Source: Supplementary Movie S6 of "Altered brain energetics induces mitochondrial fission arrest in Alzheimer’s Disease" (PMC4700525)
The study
The authors examine mitochondrial shape and dynamics in brain tissue from patients and mouse models of Alzheimer's disease, using electron microscopy, and film mitochondria in live cultured mouse neurons. Mitochondrial division depends on the GTPase Drp1.

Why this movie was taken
It is the drug-treated condition in a set of three; the others show untreated wild-type neurons and neurons from APP mice (carrying a human familial Alzheimer's mutation). Here, primary cortical neurons from wild-type embryonic (E17) mice, 7 days in culture, were treated with 2 µM 15-deoxy-Δ12,14-prostaglandin J2 (PGJ2), a GTPase inhibitor used to inhibit Drp1, for 30 min before imaging. Mitochondria are stained with TMRM (red), a dye that accumulates according to membrane potential. Single panel, confocal, 100x oil objective, 37 °C; the axon is filmed with the cell body located at the top. The methods state one frame per second, 600 frames in 10 min; this file has 310 frames, so its exact timing is uncertain. No clock or scale bar is visible in the frames supplied.

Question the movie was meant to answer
How do axonal mitochondria move and change shape over time in neurons treated with PGJ2?

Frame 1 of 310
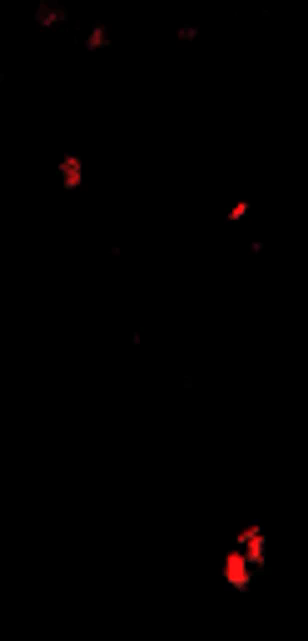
Mitochondria in an axon of a wild-type cortical neuron are holding enough membrane potential to concentrate TMRM; the dye marks only these charged organelles, so the axon itself is unseen. In neurons generally, kinesin carries mitochondria along microtubules away from the cell body and dynein carries them back, while many stay parked where ATP and calcium buffering are needed. Fusion joins them, and Drp1, a GTPase that assembles into constricting rings, divides them. PGJ2 has been present for 30 minutes, so the film asks what motion and shape look like when division should be impaired. PGJ2 is also a reactive lipid with other targets, so not every effect need come through Drp1.

At the start, the mitochondria sit in a few compact bodies separated by long stretches without signal. The strongest TMRM signal is in a pair of bodies far from the soma, with weaker ones toward it and very faint puncta between. That difference could reflect potential, mitochondrial mass or focal depth. Several bodies look lobed, which may mean clustered organelles or one constricted organelle whose linking membrane is too thin to detect. No long tubule is evident, and a single frame cannot show which mitochondria are moving or whether separate spots are connected.

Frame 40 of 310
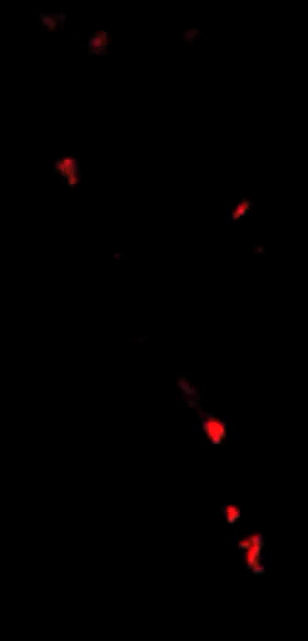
One mitochondrion, or a tight cluster, has started retrograde transport, probably driven by dynein, and appears to divide as it leaves. The brightest body far from the soma barely moves at first and overlaps its neighbour. A thin, faint, beaded extension then reaches toward the soma, about ten frames before the swollen rear slides after it. A probable explanation is that motors pull out a narrow tubule while the bulk lags, although smaller organelles travelling in line would look similar. The bridge to the neighbour narrows and parts, which could be the end of overlap or tethering. PGJ2 has not abolished transport here.

Once clear, the bulk draws out a lobe at its rear (frame 36). One frame later the bulk has jumped ahead and a small charged body sits where that lobe was, holding about a seventh of the combined TMRM signal. No mitochondrion was seen at that site before the extension and bulk arrived. The small body was therefore probably pinched off, the trailing end held by a tether while the front was pulled. In other cells, tension-driven fission of a drawn-out tubule depends on Drp1 [PMC10998583], so this division would mean that PGJ2 left some scission intact. A small organelle carried along and then dropped remains possible. The neighbour and the mitochondria nearer the soma stay essentially parked.

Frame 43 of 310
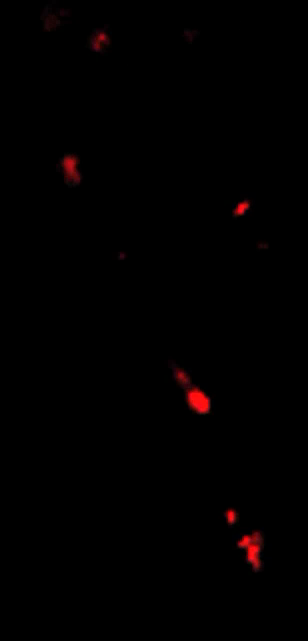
The transported mitochondrion keeps heading toward the soma, but its front and rear advance out of step. The swollen rear makes its largest jump first, while the thin leading extension hardly gains ground, so the gap between them closes. The rear then slows, and by the end the front is reaching forward again with a faint tip.

This inchworm-like sequence favours one continuous organelle: motors, probably dynein, may pull out the front, and the bulk then catches up as tension or drag is released. The extension looks thicker and brighter as it shortens, and the rear changes from a teardrop to a fuller oval, as expected if a stretched tubule recoils. Two closely spaced organelles moving unevenly remain possible, and focus could add to the brightening.

The small body left behind does not follow, so it is not travelling in convoy, at least for now. No division is visible. The other mitochondria remain parked, their outlines only flickering.

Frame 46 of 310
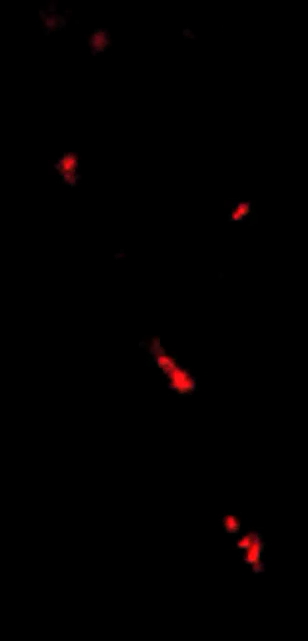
The transported mitochondrion continues its retrograde run without a pause, and front and rear now advance by similar amounts, so the inchworm-like lag does not repeat. Dynein probably has a steadier grip on its track here, with less drag on the trailing bulk. As it travels, the organelle changes shape: the smooth oval rear narrows into a wedge and then becomes lobed. The thin leading part thickens and carries much stronger TMRM signal, with a new faint tip ahead of it. Membrane and matrix may be moving forward into the extension, which would favour one continuous organelle, although two organelles drawing closer or tilting into focus could look similar. No part separates, so there is no evidence of fission.

The small body left behind shifts slightly the other way, toward the parked distal mitochondrion. The step is too short to tell kinesin transport from a tether recoiling or local drift. The remaining mitochondria stay parked.

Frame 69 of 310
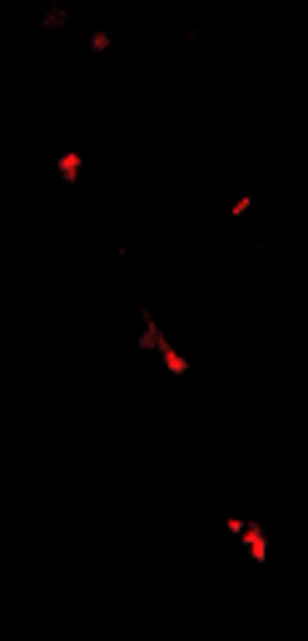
The transported mitochondrion loses its steady run: after a short step toward the soma, its bulk nearly stalls for much of the interval, then creeps forward again. The thin front hardly advances during the stall, then reaches farther ahead and splays into a forked, faint shape with a side arm. Motors on the front may be pulling along different microtubules, or the organelle may have met an obstacle or docking site. A second, dim mitochondrion crossing its path could also give the fork.

The link between front and bulk narrows almost to nothing, yet a bridge shows again afterward and ends drawn out into a taper. Constriction without lasting separation fits impaired Drp1 scission, but stretching alone, or two closely apposed organelles, could produce it.

The front's TMRM signal now fades, which weakens my earlier suggestion that contents were moving forward; thinning, defocus or local depolarisation could explain it. The small body left behind stays separate beside its parked neighbour, whose outline becomes more compact.

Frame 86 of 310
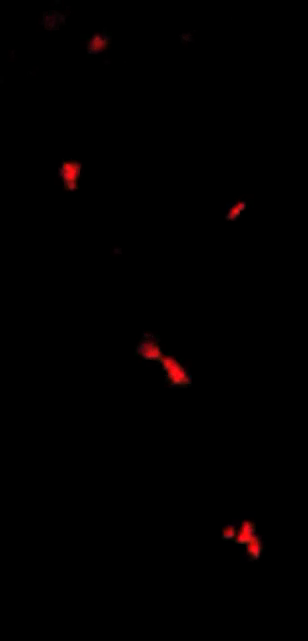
The transported mitochondrion has ended its run and is pulling itself in. Its bulk makes no further progress toward the soma; its slight backward shift is close to the small drift shared by the parked mitochondria. The front retracts by more than that: the forked extension shortens, with its thin tip fading in and out, and gathers into a compact head. Motors have probably lost their pull on the front, letting membrane tension recoil the stretched tubule.

The head's TMRM signal recovers as it compacts, which argues against lasting depolarisation and suits thinning or defocus as the cause of the earlier fading. The organelle now resembles a dumbbell, its narrow neck varying in width without a clear break. That fits impaired Drp1 scission, but a second mitochondrion docked end to end, perhaps fusing, would look similar.

The distal parked mitochondrion reshapes into two lobes meeting at a waist, while the small body beside it stays separate.

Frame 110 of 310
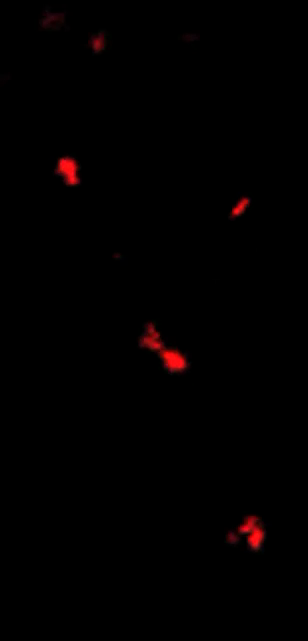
The stalled mitochondrion stretches its neck and then snaps partly shut, repeating the inchworm mechanics of its earlier run. At first the bulk rounds up and slips slightly away from the soma while the front stays put, so the neck lengthens into a faint, beaded thread. The bulk then jumps toward the front, growing fuller and brighter as the neck shortens, and the front pushes a thin tip toward the soma. Stored membrane tension, renewed dynein pull or both could drive the jump. Recoil after such thinning favours one continuous organelle, and no lasting break appears, which fits impaired Drp1 scission without proving it; two tethered mitochondria remain possible.

The front loosens into a broad, dim, briefly loop-like shape, perhaps a curled tubule, so its earlier TMRM recovery was temporary. My statement that the run had ended was premature, though net progress is small.

In the distal cluster, the small body seems to touch its neighbour, then reappears separate and dimmer; this contact could be overlap. The other mitochondria stay parked.

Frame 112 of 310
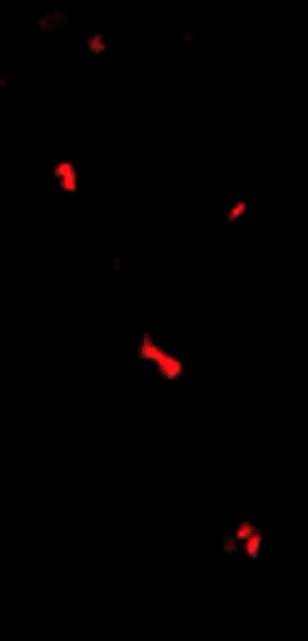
The stalled mitochondrion, previously a dumbbell, now fills out its neck and becomes a short, continuous rod. Its bulk shifts only as far as the parked mitochondria do, so that is shared drift, not transport. The front retracts toward the bulk by more than that: the loose, loop-like part gathers into a compact head, leaving one faint tip toward the soma. The neck is still pinched as the head brightens, then abruptly widens and carries strong TMRM signal while the bulk slims.

Membrane and matrix probably flow from the bulk into the neck as stretch is released, so this constriction reversed instead of ending in division. That strengthens the case for one continuous organelle and fits impaired Drp1 scission, although constrictions can also relax without PGJ2. Fusion of two docked mitochondria, or tilting into focus, could look similar.

In the distal cluster, the parked mitochondrion's two lobes draw slightly apart across a narrow dim gap. This is too brief to call fission, as a thin bridge could go undetected.

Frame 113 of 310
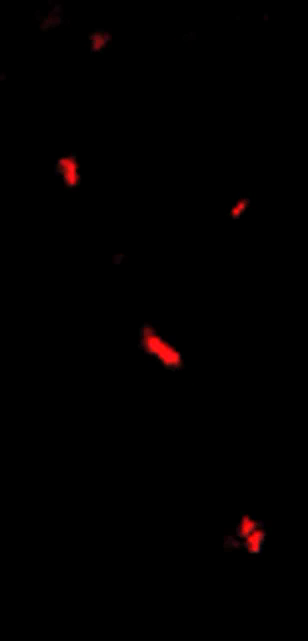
The stalled mitochondrion completes its change from dumbbell to rod: the waist is nearly gone, and the swollen rear slims until the body is almost even in width. Membrane and matrix have probably redistributed along the organelle as stretch was released. This supports the previous note's view that the constriction reversed rather than ending in division. It fits impaired Drp1 scission, but such relaxation can also happen without PGJ2, and fusion or tilting could look similar.

The parked mitochondria all shift slightly toward the soma together, so that part of the movement is shared drift. The rod's rear moves about twice as far, while its faint tip gains only a little beyond the drift. The rear is therefore catching up, more like recoil than a renewed dynein-driven run, though one short step cannot separate them. The tip broadens but stays dim, probably thin or out of focus.

In the distal cluster, the two lobes lie close together across a narrow dim gap, still without evidence of lasting separation.

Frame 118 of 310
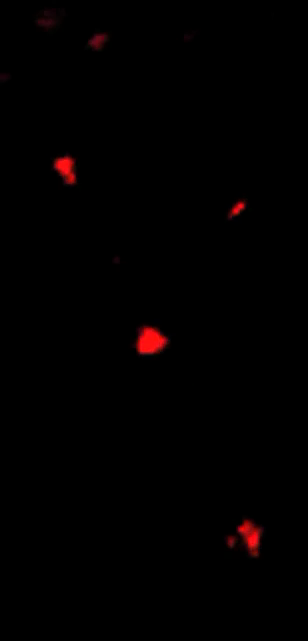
The stalled mitochondrion collapses from a rod into a compact, blunt body, mainly because its rear keeps moving toward the soma while the front gains almost nothing. The rear's advance clearly exceeds the small drift of the parked mitochondria. As the bulk gathers, the front briefly thins into a dim tip reaching somewhat farther toward the soma. This tip then shortens and disappears into the body, probably because dynein pulled out a narrow tubule and membrane tension drew it back. The rod was therefore a passing stage of the inchworm cycle, not a settled shape.

The organelle keeps strong TMRM signal, so this rounding does not look like swelling after depolarisation. Nothing is left behind, which argues against fission, though tilting could also foreshorten it.

In the distal cluster, an arch of signal bridges the two lobes. The earlier gap was therefore probably a thin or defocused link, unless separate lobes overlap. The small neighbour stays apart. The parked mitochondrion on the soma side changes from a bent rod to a head with a narrower tail, without travelling.

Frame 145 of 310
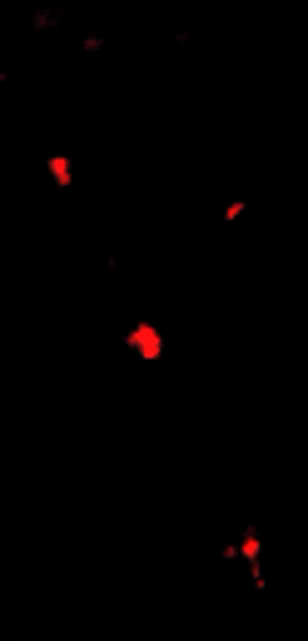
The stalled mitochondrion has stopped gaining ground and instead keeps reshaping in place, its position following only the shared drift. From its compact form it lengthens into a rod, pinches into a dumbbell, then rounds up again without splitting. This is another reversible constriction, compatible with impaired Drp1 scission but not specific to it. A dim side arm then opens and persists while the bulk bends. It may be a curled tubule loosening, perhaps pulled on another track, although an overlapping second mitochondrion would look similar.

The distal parked mitochondrion changes most late in the interval. Its arched, two-lobed form gives way to one rounded body near the former distal lobe, with a dim stub toward the soma and a thin, beaded tail reaching away from it. Kinesin may be drawing out a tubule. The beads could be varicosities or separate small organelles, so fission is unproven. The small neighbour fades and returns, probably through focus, so its dimming is not loss.

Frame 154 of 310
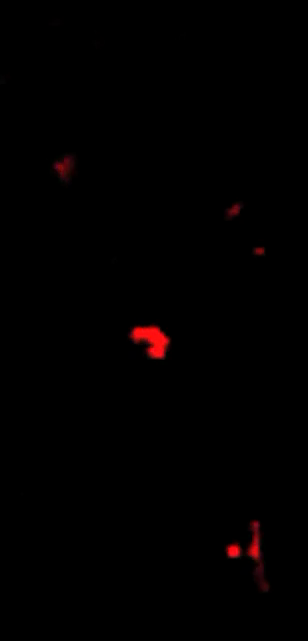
The stalled mitochondrion opens from a rounded body into a hook and holds that form without travelling. Its dim side arm becomes as strong in TMRM as the rest, and the two limbs stay joined through a broad bend. This favours a curled tubule uncoiling, or tilting into view, over fission. The limbs flex slightly, but neither separates. An overlapping second mitochondrion is less likely, though fusion remains possible.

Much of the abrupt change elsewhere is probably a focal shift: within a few frames the soma-side mitochondria dim together, while the small distal neighbour and a punctum just distal to the small mitochondrion off to the side both brighten. That punctum was faintly present at the start of the film, so it has not arrived by transport. The opposite changes in different places mean that the dimming need not be depolarisation.

In the distal cluster, the rounded body now looks slender, joined to a clearer soma-ward stub and a dim, nearly continuous tail. That makes varicosities on one tubule likelier than separate fragments, consistent with little division under PGJ2 but no proof of Drp1 inhibition.

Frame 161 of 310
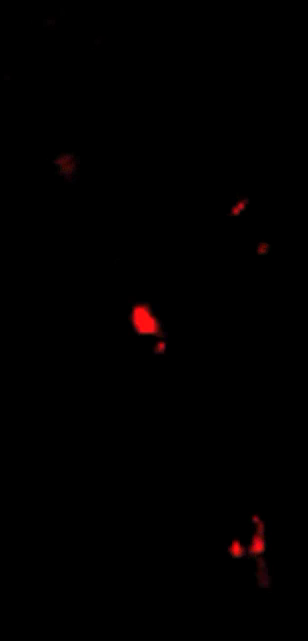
The stalled mitochondrion breaks out of its hook and moves toward the soma again, leaving part of its distal limb behind. The hook holds its shape at first, pinching slightly where the limbs meet. Its side arm then folds into a compact body, which advances well beyond the shared drift, while the distal tip moves only with the drift. The link between them stretches into a taper, then a dim bridge, and finally a gap.

Dynein is probably pulling the bulk while a tether or docking site holds the tip, the same geometry as when it left a small body behind early in its run. Most of the limb's contents seem to have entered the bulk, since the remnant is much smaller than the limb was. It keeps some TMRM signal, so it is still charged.

This is the second candidate for fission, and if lasting it would again mean that PGJ2 has not fully blocked division, or that pulling alone can break a tubule. Several necks this thin recovered, so an undetected thread, or two mitochondria separating, remains possible. The other mitochondria stay parked, with only flickering outlines.

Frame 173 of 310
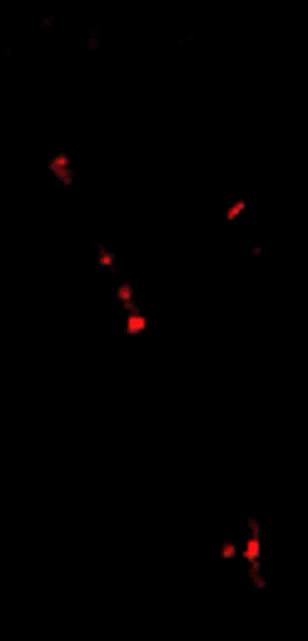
The stalled mitochondrion takes back its distal limb and then sends a new tubule toward the soma. The separated remnant first gives way to a dim tail reaching its former site; the tail shortens and vanishes as the bulk rounds up. This was therefore probably a stretched, undetected link recoiling, which weakens my latest fission candidate, though rapid re-fusion or loss of the remnant from focus is possible.

After a pause as a compact body, the front tapers, then quickly extends into a small head joined to the bulk by a dim, beaded neck. The bulk moves only with the shared drift but becomes much smaller, so its membrane and matrix probably flow forward as dynein pulls, although tilting or focus could contribute.

Farther toward the soma, a punctum on the same path strengthens sharply in TMRM without advancing. A faint punctum has held this place since the start of the film, long before the tubule came near, so it is probably a small parked mitochondrion, not a bead of the new tubule. The soma-side mitochondria also recover now, so returning focus explains part of the brightening. The punctum nevertheless becomes brighter than at any earlier time, and dim specks lie between it and the tubule, so early contact is possible. The distal cluster remains parked.

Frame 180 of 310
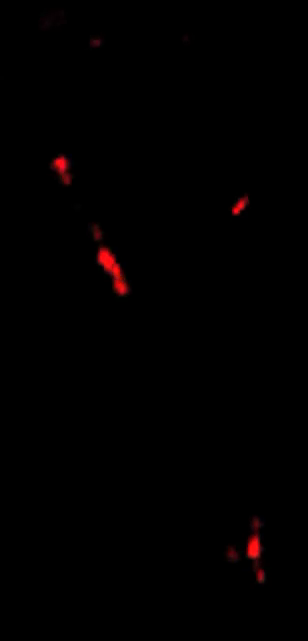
The mitochondrion completes the cycle it began by sending out a tubule, pulling its bulk forward into a real retrograde advance. At first the head fills and elongates while the rear shrinks and hardly moves, so the dim, beaded neck becomes a continuous rod with strong TMRM signal. This supports membrane and matrix flowing forward through one organelle. The rear then comes loose and moves quickly, far beyond the shared drift, and the rod shortens into a compact, lobed body. Dynein pull on the front, followed by release of a rear tether, would explain the slow start and fast finish. The neck is drawn in rather than cut, so no fission occurs here.

The head reaches the long-parked punctum, which brightens in place and then loses its separate outline in a dim taper ahead of the rod. The body now covers its site, with one faint spot still ahead. Two mitochondria have therefore met: they may be fusing, or the small one may be overlapped or pushed ahead. TMRM cannot tell these apart without a matrix-mixing test. The distal cluster stays parked, and its small neighbour only flickers.

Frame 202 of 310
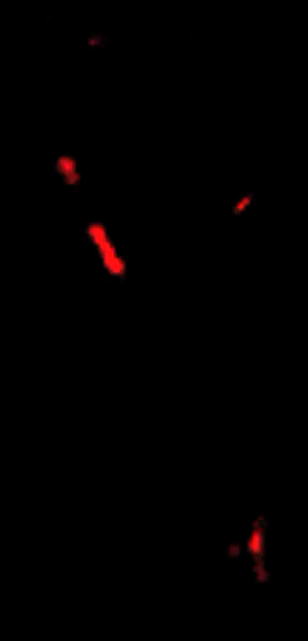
The mobile mitochondrion turns its lobed form into a longer-lasting rod, advancing toward the soma in two short steps with a pause between. In the first step, its waist fills and its rear comes forward well beyond the shared drift, while the front extends into the site of the faint spot, which is no longer separate. The spot may have been the new leading tip, or the small parked mitochondrion pushed ahead. In either case the small mitochondrion no longer has an outline of its own, so it has probably fused with the rod, although overlap would look similar.

During the pause the rod bends, straightens and only flickers at a dim front tip; late on, the rear steps forward again and the tip becomes blunt, with strong TMRM signal. Dynein pull working against a rear tether could explain this stop-and-go. Nothing is shed, which fits impaired Drp1 scission without proving it.

The parked soma-side mitochondrion alternates between two lobes and a bent form without lasting separation. The small mitochondrion off to the side drifts about a third of its length toward the soma and then returns, a short to-and-fro that could be motor pull against a tether or movement of its neurite. The distal cluster stays put; its tail remains dim and beaded.

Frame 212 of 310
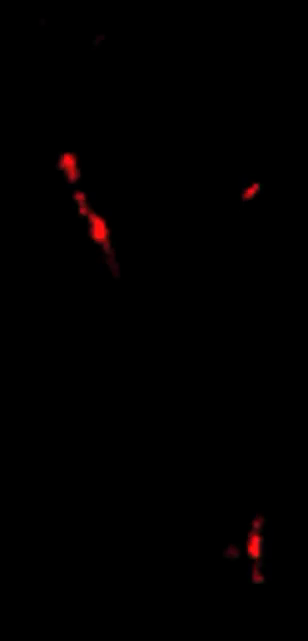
The mobile mitochondrion is being drawn out at both ends as its bulk resumes retrograde movement. First a thin arm emerges from its front and bends sideways. The rod then thins and shortens into a spindle, and finally the arm straightens into a beaded tubule reaching toward the soma-side mitochondrion. Dynein probably pulls this arm, which may have found its track only after searching sideways. Behind the bulk, a dim, tapering tail extends back to where the rear had been, suggesting a tether still holds that end while contents flow forward. No piece visibly separates, consistent with impaired Drp1 scission but not specific to it.

The soma-side mitochondrion reshapes without travelling, briefly showing a ring-like head, perhaps a curled tubule. A narrow gap still separates it from the new arm, so contact or fusion is unproven.

The small mitochondrion off to the side, after its earlier to-and-fro, moves nearly its own length toward the soma while the distal cluster stays put. This exceeds the shared drift and may be transport, though its neurite could have shifted.

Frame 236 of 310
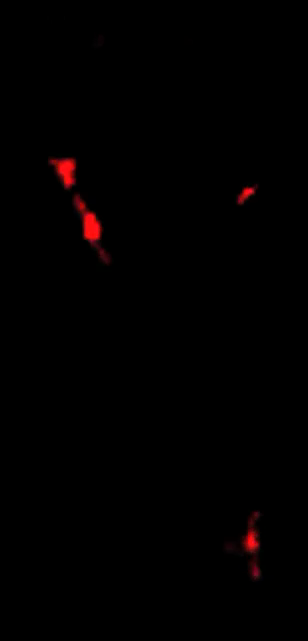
The mobile mitochondrion has stalled again and is slowly taking in its stretched ends. Its charged bulk moves little beyond the sideways drift shared with the others. The trailing tail loses roughly a third of its length, and the front arm ends only slightly shorter. The tail probably recoils under membrane tension as a rear tether loosens, while the arm, perhaps still held by dynein, no longer pulls the bulk forward.

Early on, the arm makes real contact with the soma-side mitochondrion: for about four frames the gap fills, with strong TMRM signal across it at frame 215. The arm's tip then folds sideways, and apart from one flicker the gap persists. After the contact the soma-side mitochondrion's TMRM signal rises about one and a half times, while the distal cluster and the small mitochondrion off to the side do not brighten. Brief fusion with passage of contents would explain this, and paired fusion and fission is known in other cells [PMC3359327]. Simple tethering, with this mitochondrion returning to focus, remains as likely, because it was equally bright before the focal shift. If fusion did occur, the parting was a division.

The soma-side mitochondrion shifts slightly away from the soma, perhaps through local axon movement, then sends out a short side tubule. The small mitochondrion off to the side holds its new position without advancing further. The distal cluster stays put, its TMRM signal fluctuating.

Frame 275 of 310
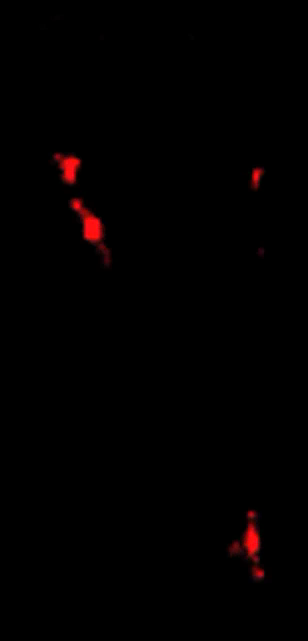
The mobile mitochondrion stays stalled, held out at both ends rather than taking them in. Its charged bulk does not advance and its beaded tail keeps its length, so the slow recoil I described earlier has not continued. The front arm thickens as the bulk flares into it, thins again, and ends with a small TMRM-bright bead at its tip. Membrane and matrix probably move between bulk and arm, though focus also varies; the bead remains joined by a neck, so it is not fission.

The soma-side mitochondrion twice narrows toward two lobes and refills, more reversible constriction without lasting division. The gap to the arm persists and ends slightly wider, arguing against fusion.

Late on, the small mitochondrion off to the side swings upright and jumps about its own length toward the soma while the others stay put. This revives the case for intermittent retrograde transport, though local neurite movement remains possible. A faint punctum behind it was visible before the jump, so it was probably not shed then. The distal cluster stays parked, its neighbour flickering.

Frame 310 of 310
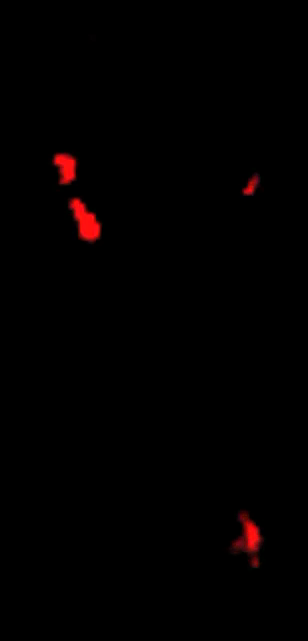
The mobile mitochondrion finally takes in its trailing tail, but this time the release produces no forward run. The tail keeps its length for most of the interval, then quickly shortens to a stub and vanishes, leaving no fragment behind. The bulk moves only with the shared sideways drift. A rear tether has probably let go and membrane tension drawn the tubule in, while dynein pull on the front is too weak or too firmly opposed to advance the bulk. The front arm bends, straightens and fills into a thick neck with strong TMRM signal, so membrane and matrix may have entered it, though focus could contribute to both changes.

The soma-side mitochondrion takes its side tubule into a bent body, still separated from the arm by a gap. The small mitochondrion off to the side tilts and slips about halfway back, so its jump was not sustained transport, although it ends closer to the soma than it began the film. The distal mitochondrion's tail also shortens.

The film ends with transport intermittent, most necks refilled, and one probable division, the small body left behind early in the run. Scission may therefore be reduced under PGJ2 but does not look abolished, and this film alone cannot attribute either to the drug.

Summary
TMRM marks charged mitochondria in the axon; the axon itself is unseen. Mitochondrial position probably reflects dynein and kinesin pulling against tethers, while fusion and Drp1-driven division set shape. Most mitochondria stayed parked, changing outline. One distal mitochondrion began moving toward the soma, left a small charged body behind as its rear lobe parted (frames 36-37), and travelled until about frame 69. By frame 86 it was a stalled dumbbell. It then advanced in inchworm-like steps, compacting by frame 118, and opened into a hook by frame 154. A near-separation at frame 161 was apparently reversed by frame 173, when a new front tubule extended. The bulk followed by frame 180, meeting and probably absorbing a small parked mitochondrion, and advanced further by frame 212. It briefly touched a soma-side mitochondrion (213-216), stalled there stretched at both ends, and took in its tail by frame 310. A small mitochondrion elsewhere moved in short steps, partly reversed, ending somewhat nearer the soma. The frame interval is uncertain: 310 frames last about five minutes at one per second, so I give no speeds.

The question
Partly. In this PGJ2-treated axon, most mitochondria stay parked, while one moves far toward the soma in stops and starts (frames 1, 86, 180, 310). Shapes change repeatedly: necks form and refill (86-113), a hook opens (154), and tubules extend and retract (173-180, 212-310). One probable division occurs at 36-37: the small body stays separate for about 50 frames, then touches the distal neighbour and parts from it again. The other candidate (161) seemed to reverse by 173. Division may therefore be reduced, but does not look abolished. The untreated film is also mostly parked organelles, with one small body drawn out on a neck from a cluster and moving off; the APP film shows one rod making long runs past parked ones. None of the three films alone shows an effect of the drug, which needs quantification across neurons.

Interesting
First, division and near-division both happen where the front is pulled and the rear is held (36-37, 161). Tension may drive scission; in other cells, force-induced fission of drawn-out tubules needs Drp1 [PMC10998583]. I am fairly confident of the separation at 36-37, less of its mechanism, since a small organelle could have been carried and dropped. Labelled Drp1 and outer membrane, with Drp1 knockdown against PGJ2 and vehicle, would test it.

Second, very thin necks refill (86-113, 161-173), and the front often extends before the bulk catches up (20-43, 173-180). Constriction may proceed without completed scission, or stretch may simply relax. Confidence is moderate. Labelled microtubules, acute dynein inhibition and syntaphilin loss would separate pulling and tethering from scission.

Third, the mobile mitochondrion meets two others. A punctum parked on its path from the start loses its own outline (177-182), and nothing remains at its site after the tail recoils. The soma-side mitochondrion brightens about one and a half times after brief contact (213-216). Fusion is likely for the first, unresolved for the second, where returning focus is an equal explanation. The faint mitochondria nearest the soma also fade, but they drop abruptly in the focal shift near frame 146, so focus is likelier than depolarisation. Matrix photoactivation, with z-stacks and a potential-independent marker, would decide.

